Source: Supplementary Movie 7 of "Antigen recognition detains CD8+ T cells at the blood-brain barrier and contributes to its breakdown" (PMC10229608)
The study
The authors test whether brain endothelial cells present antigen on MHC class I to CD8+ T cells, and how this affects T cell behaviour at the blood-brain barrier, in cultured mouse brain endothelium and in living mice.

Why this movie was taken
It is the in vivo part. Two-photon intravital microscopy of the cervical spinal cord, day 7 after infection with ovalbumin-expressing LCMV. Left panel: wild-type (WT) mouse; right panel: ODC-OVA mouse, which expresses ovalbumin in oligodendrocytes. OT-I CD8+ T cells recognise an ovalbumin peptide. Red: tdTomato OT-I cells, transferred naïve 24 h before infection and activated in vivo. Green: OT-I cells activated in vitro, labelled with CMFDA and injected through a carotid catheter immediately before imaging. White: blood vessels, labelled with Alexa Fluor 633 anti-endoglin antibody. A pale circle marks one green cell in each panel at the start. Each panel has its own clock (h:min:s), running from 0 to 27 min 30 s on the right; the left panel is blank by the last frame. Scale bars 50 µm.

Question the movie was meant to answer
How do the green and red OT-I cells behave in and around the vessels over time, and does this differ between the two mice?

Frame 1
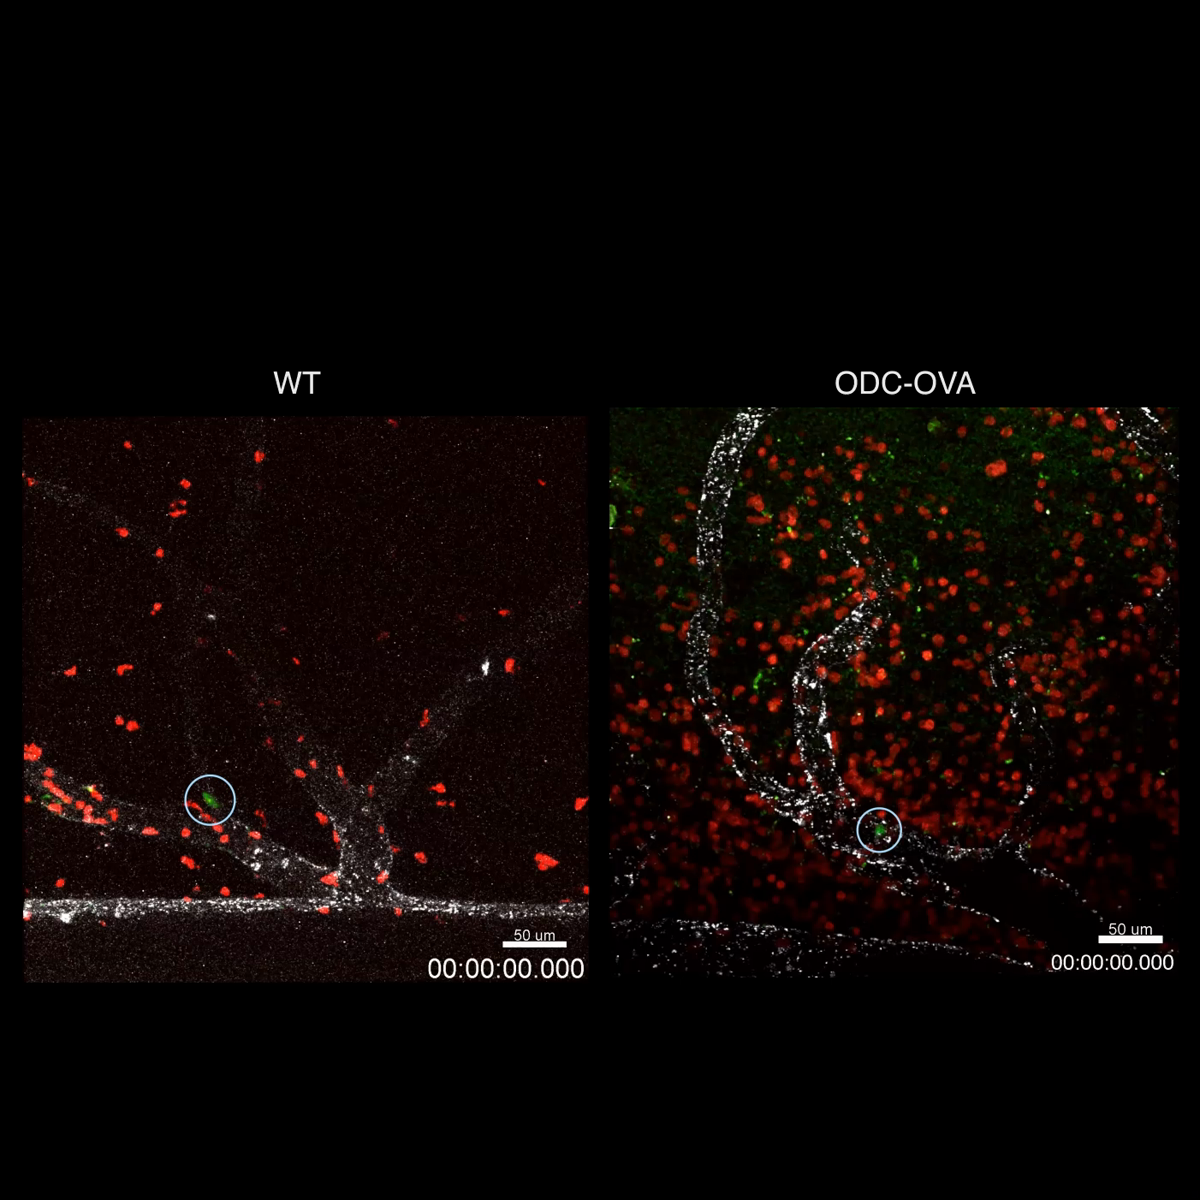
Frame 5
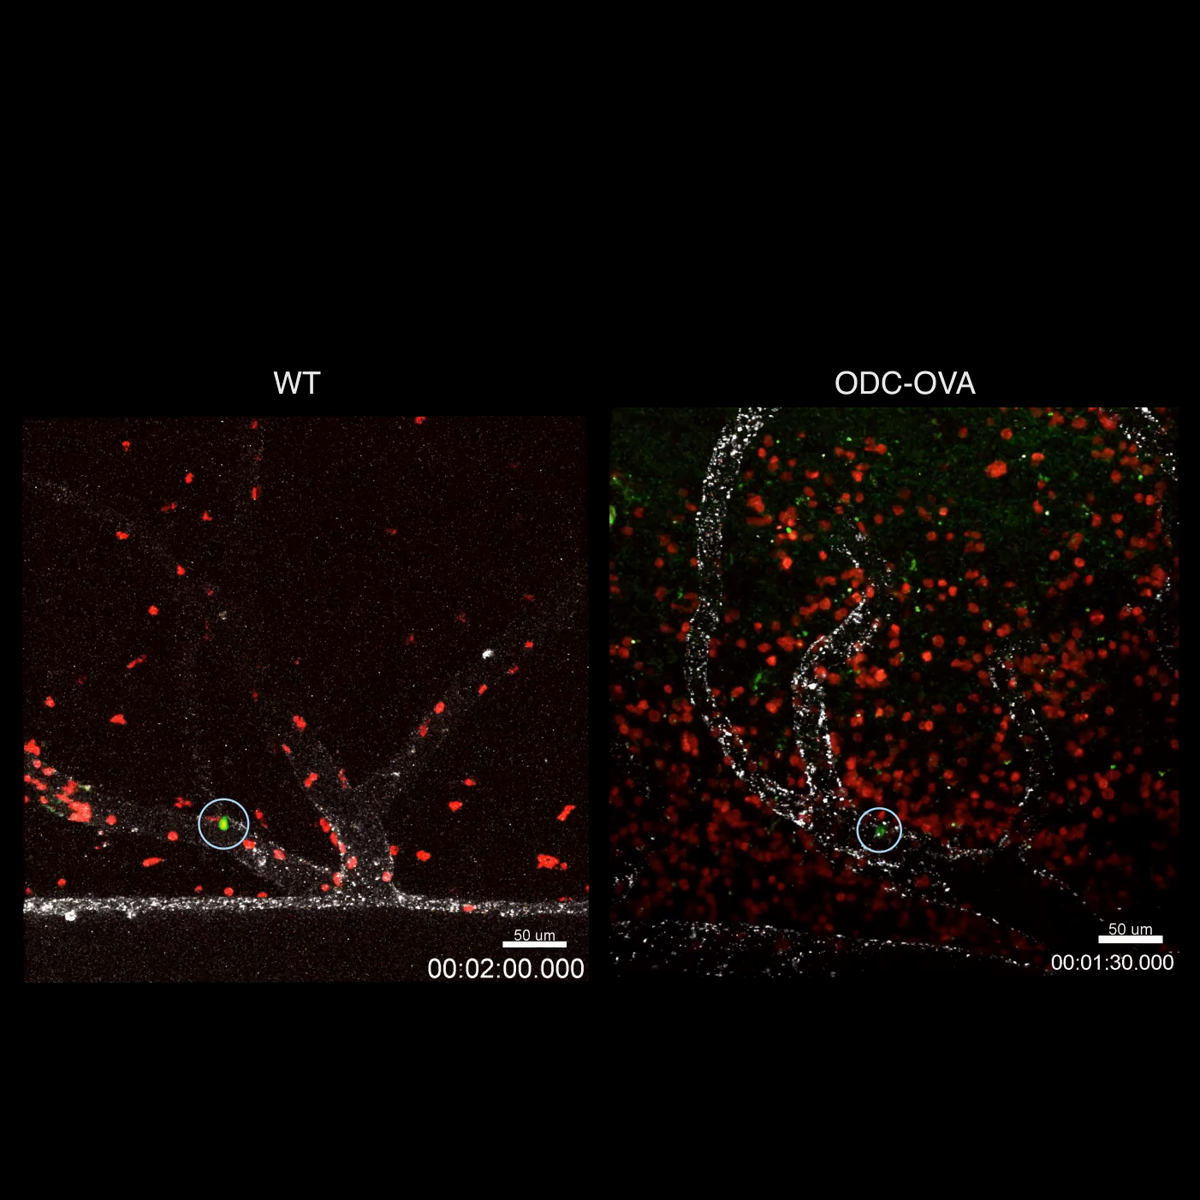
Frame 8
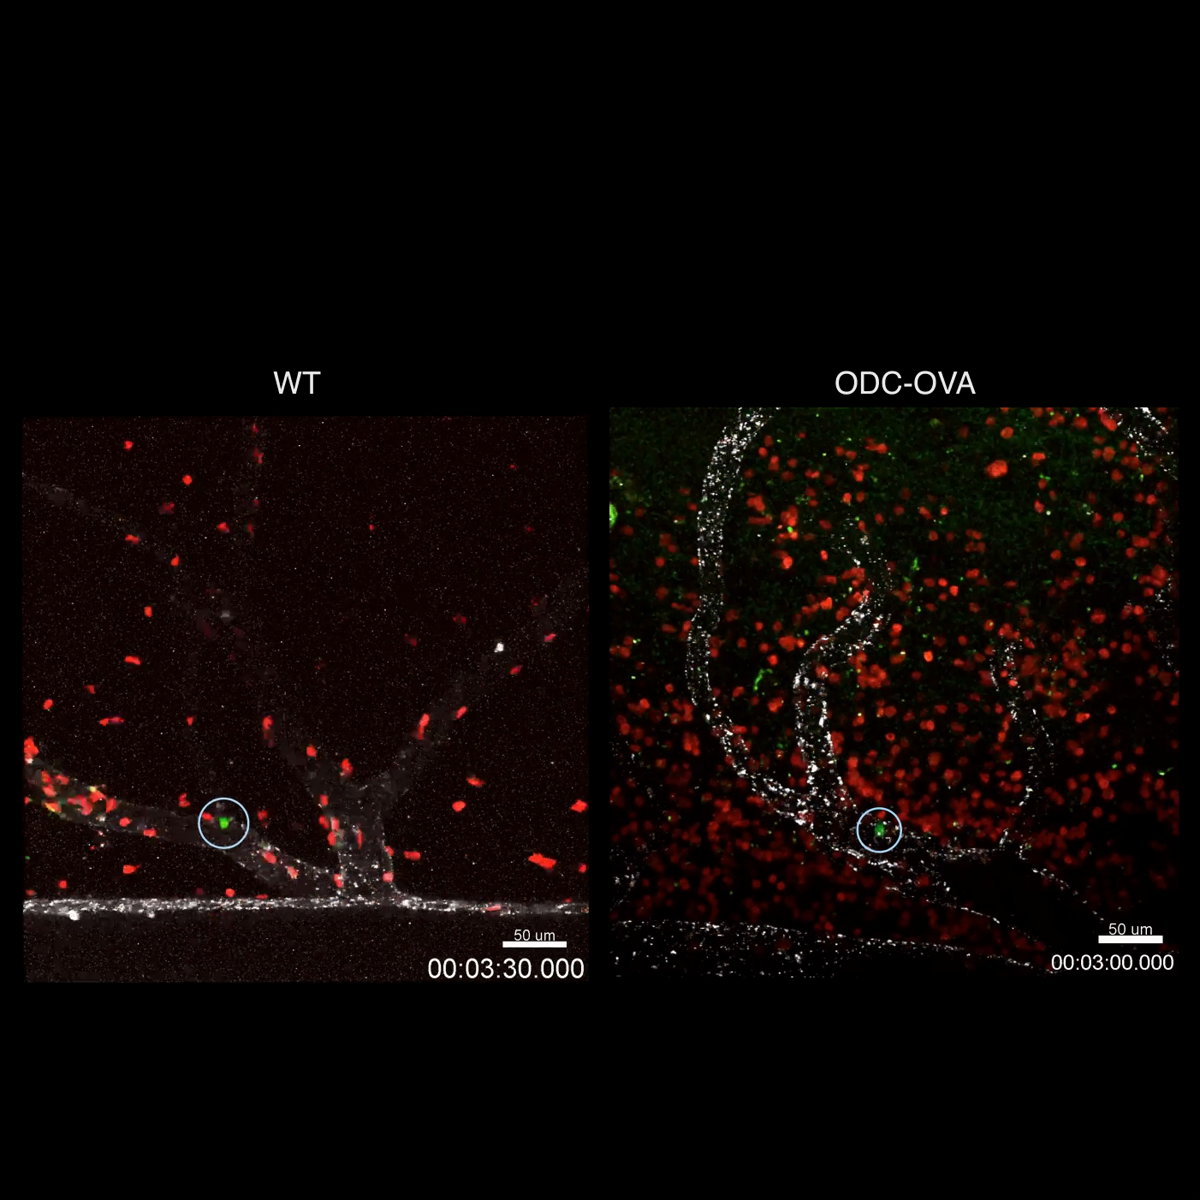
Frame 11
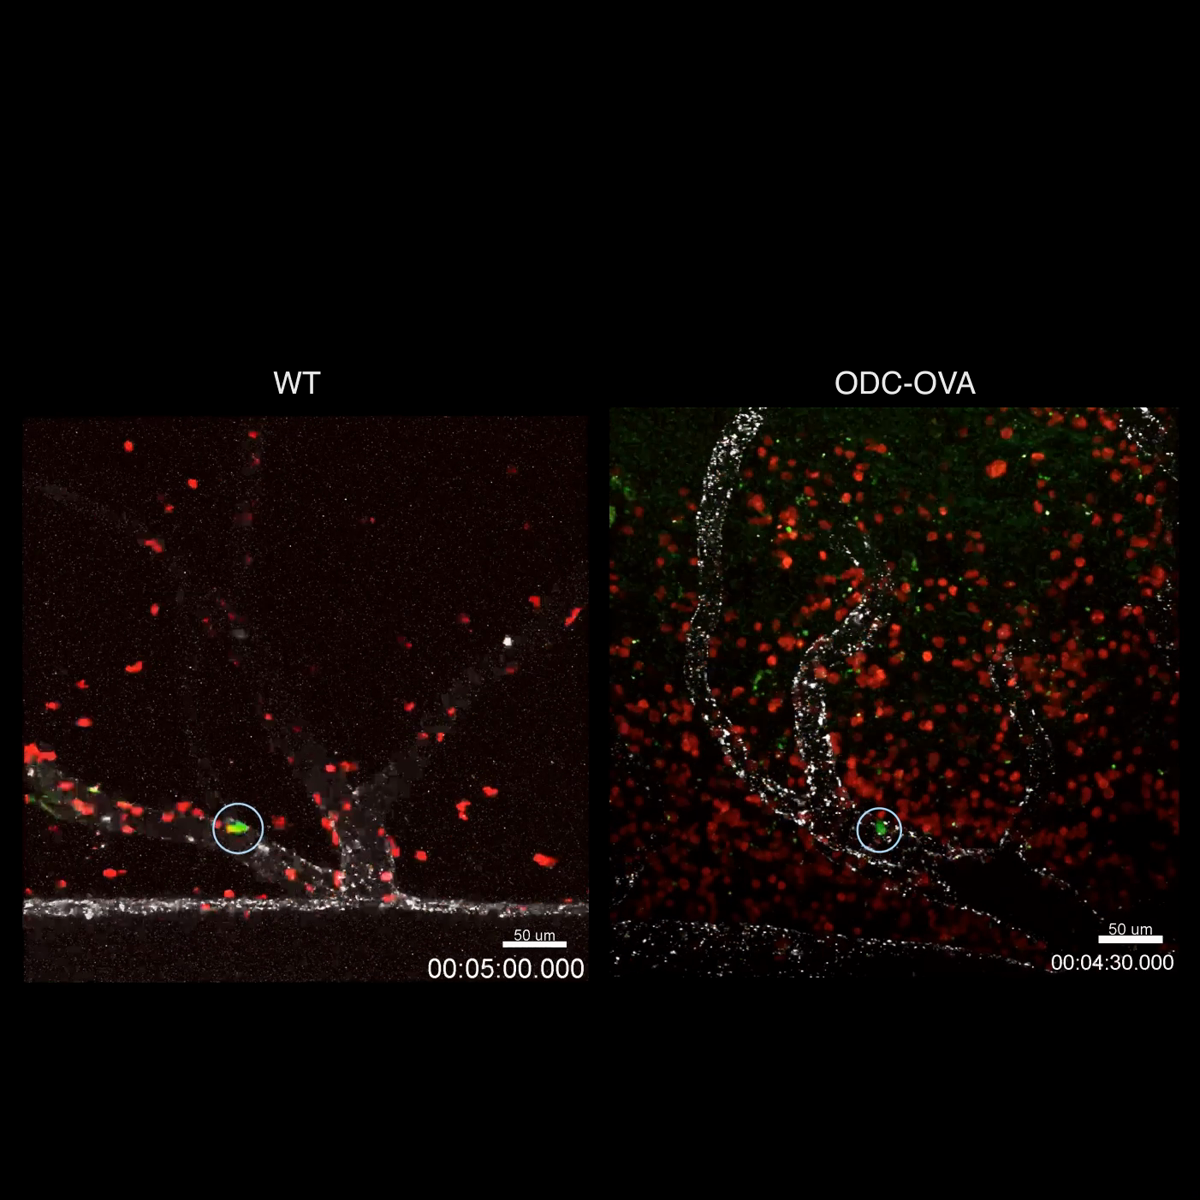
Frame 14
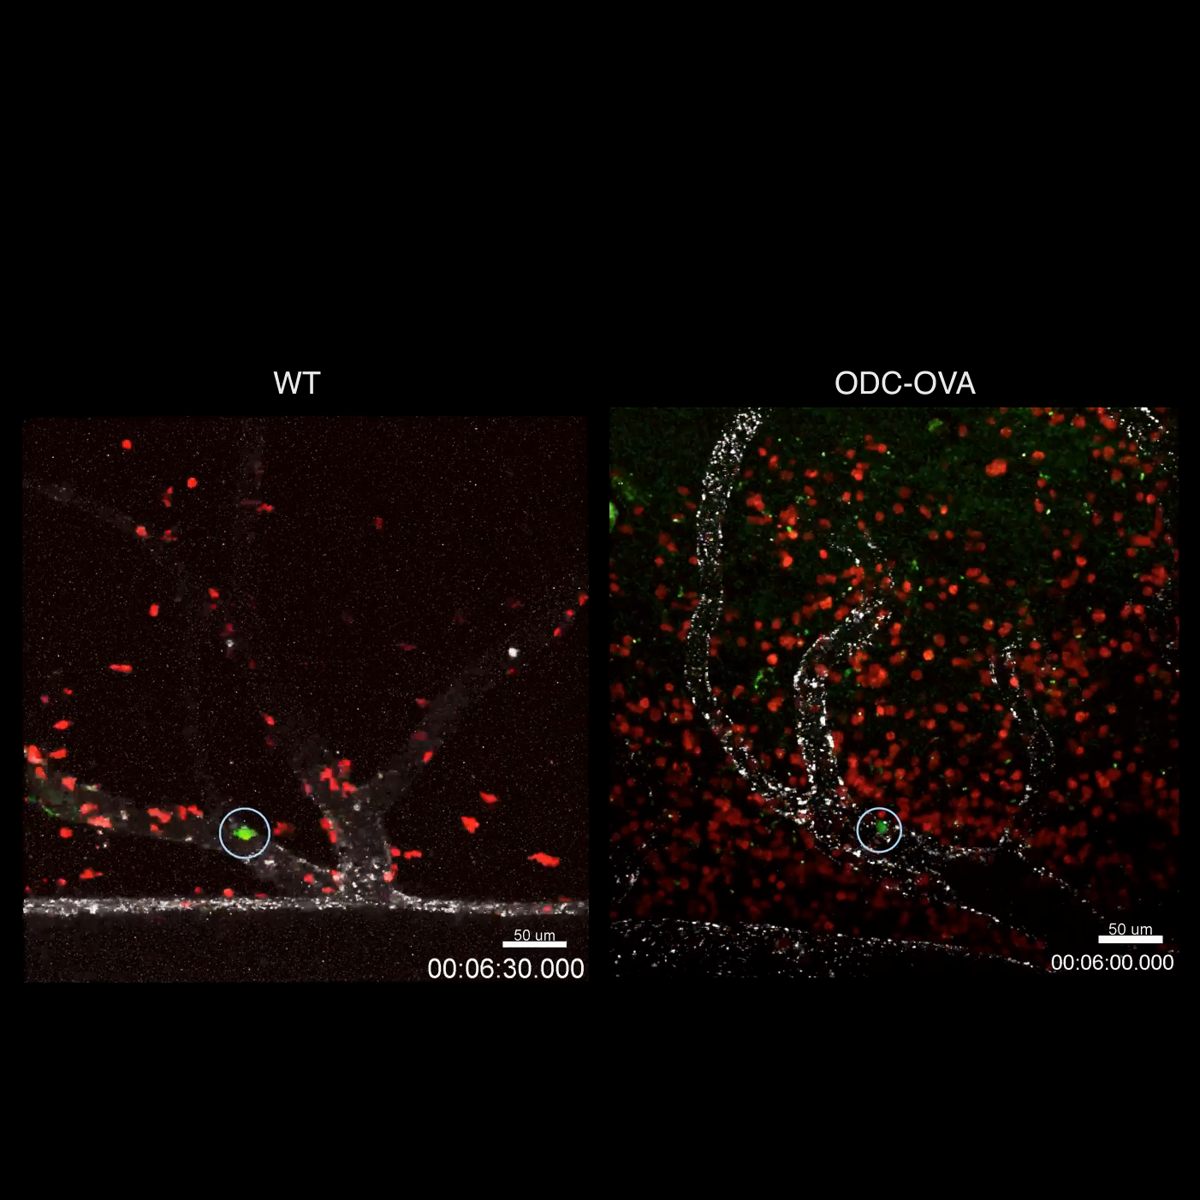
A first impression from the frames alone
More endoglin-bright bodies crawl on other WT vessels at about the same speed as the one in the venule. Frames: besides the bright body already followed in the venule, one moves down the middle branch toward the junction from the start to about 15 min, covering roughly 120-130 µm (about 8-9 µm/min), then stops or backs slightly. Another appears at the top of the faint upper vessel near 23 min 30 s and descends about 45 µm by 28 min. Similar slow speeds on separate vessels argue against loose debris carried by blood flow. Inference: they may form a class of slowly patrolling cells that carry the anti-endoglin antibody, such as monocytes or macrophages, or leukocytes that picked up antibody through Fc receptors. They share the wall with OT-I cells and could present antigen or alter adhesion, which the background does not consider.

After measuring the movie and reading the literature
Unexplained stained cells crawl inside spinal cord vessels
In one wild-type mouse, five cell-sized bodies carrying the vessel-wall stain, with no visible colour of either studied T cell group, creep along spinal cord vessels about as fast as crawling white blood cells; what they are was not tested.

Stated first: what these bodies are was not tested, and cannot be from this file. There is one wild-type mouse, one movie, and no isotype control, Fc block, myeloid reporter or depth information.

What is seen is solid. Five of five white bodies, each on its own vessel segment, creep for minutes at median 6.5-13 µm/min, against 1.8 for a fixed spot. The two the first reader named are confirmed: the middle-branch body covers 133 µm in 15 min, then backs up about 9 µm; the top-vessel body enters at 23-23.5 min and descends about 50 µm by 28 min. I had first dated this later because my crop cut off the panel's top rows; the first reader was right.

Two of the five also jump, 38 and 82 µm in one interval. One bright spot stands before and one after each jump, which suggests a cell letting go and reattaching, hence in the lumen. Replacement by another body is not excluded, and a dim spot remains at one old site.

Leukocytes are the best explanation, about 65%. Three of five are 6-8 µm across, one wanders both ways, and one heads opposite to three others. But the middle-branch and top-vessel bodies are only 4-5 µm and move toward the presumed drain, which fits fragments or aggregates. Speed fits patrolling monocytes and OT-I cells equally. Edges lack red or green excess, though bright cores are saturated. Antibody capture by Fc receptors is a guess, helped by the tenfold dose over the lab's protocol and by fresh monocytes lacking endoglin.

The wider idea, that they alter OT-I cells, found no support: contact with red cells is about or below the time-shuffled level. Nor can the mice be compared. My detector found no mobile body among 89 blobs in ODC-OVA, but a spike-in test showed that it misses small ones.

The paper prints these bodies in Fig. 7E without comment; the movie legend calls white vessels only. Figs. 7 and 8 and Supplementary Fig. 8 do not describe them. Crawling monocytes in inflamed spinal cord vessels are known. What remains new is small: cells bearing an endothelial antibody may be joining the picture, a caution for users of this stain. Isotype antibody with Fc block in a reporter mouse would settle it.

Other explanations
1. Aggregates, platelet clumps or endothelial fragments (17%). For: A and B 4-5 µm; A, B, C toward the presumed drain; 2 of 5 jump. Against: slow creep for minutes in 5 of 5, D's two-way wandering, E's heading, shape change.
2. Endogenous unlabelled T cells or dying cells with antibody: counted inside the 65% if T cells, about 10%. For: OT-I-like speed. Against tdTomato or CMFDA cells: no edge colour excess; cores saturated.
3. Perivascular or leptomeningeal macrophages (10%). For: Fig. 8 shows such cells take up ovalbumin at this site, and endoglin rises with macrophage differentiation. Against: movement and jumps, if the jumps are real.
4. Unrelated bodies entering focus, drift or registration (8%). For: the A and D jumps, the distorted frames 55-56, D's residual dim spot. Against: B, C, E tracks need no jump; spot counts either side of each jump.

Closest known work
Nearest: PMC5332504 (opened by keyword): CX3CR1-GFP monocytes crawling inside spinal cord vessels, more after immunisation and in EAE. Left as new: only that bodies bearing injected anti-endoglin are seen doing this, in 1 WT mouse after LCMV-OVA.
PMC5742122 (opened): patrolling speeds and the Fc caveat; not CNS.
PMC9128835 (opened): injected anti-CD45.2 shows rolling, crawling and adherent leukocytes in brain venules; label intended.
PMC5387098 (opened): same lab's anti-endoglin method; passages found do not mention such cells; videos not seen.
PMC4806930 (opened): endoglin absent on fresh mouse monocytes and granulocytes.
PMC5131904 (opened): myelomonocytic and CD8 T cells on brain vessel lumen in malaria.
PMC5821889 (opened): patrolling monocytes present to CD4 T cells in kidney.
PMC8485030, PMC7062284: found by search, not opened.

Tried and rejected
Difference between mice: 0 of 89 ODC-OVA blobs lay off permanently white sites, but a positive control weakens this. WT bodies pasted on ODC-OVA vessels were counted as non-static in only 12/222 (A), 1/12 (B), 39/132 (C), 99/288 (D), 26/126 (E), and the detector found A in 4/37 and B in 0/2 of their own WT frames. Small bodies would be missed; a persistent C- or D-like one would probably be caught. No difference is claimed.
Drift as cause: rejected (at most about 3 px). Preferential contact with red cells: not found. Speed as identity: rejected. My first B onset, 25 min: wrong, a crop error, corrected in a check.

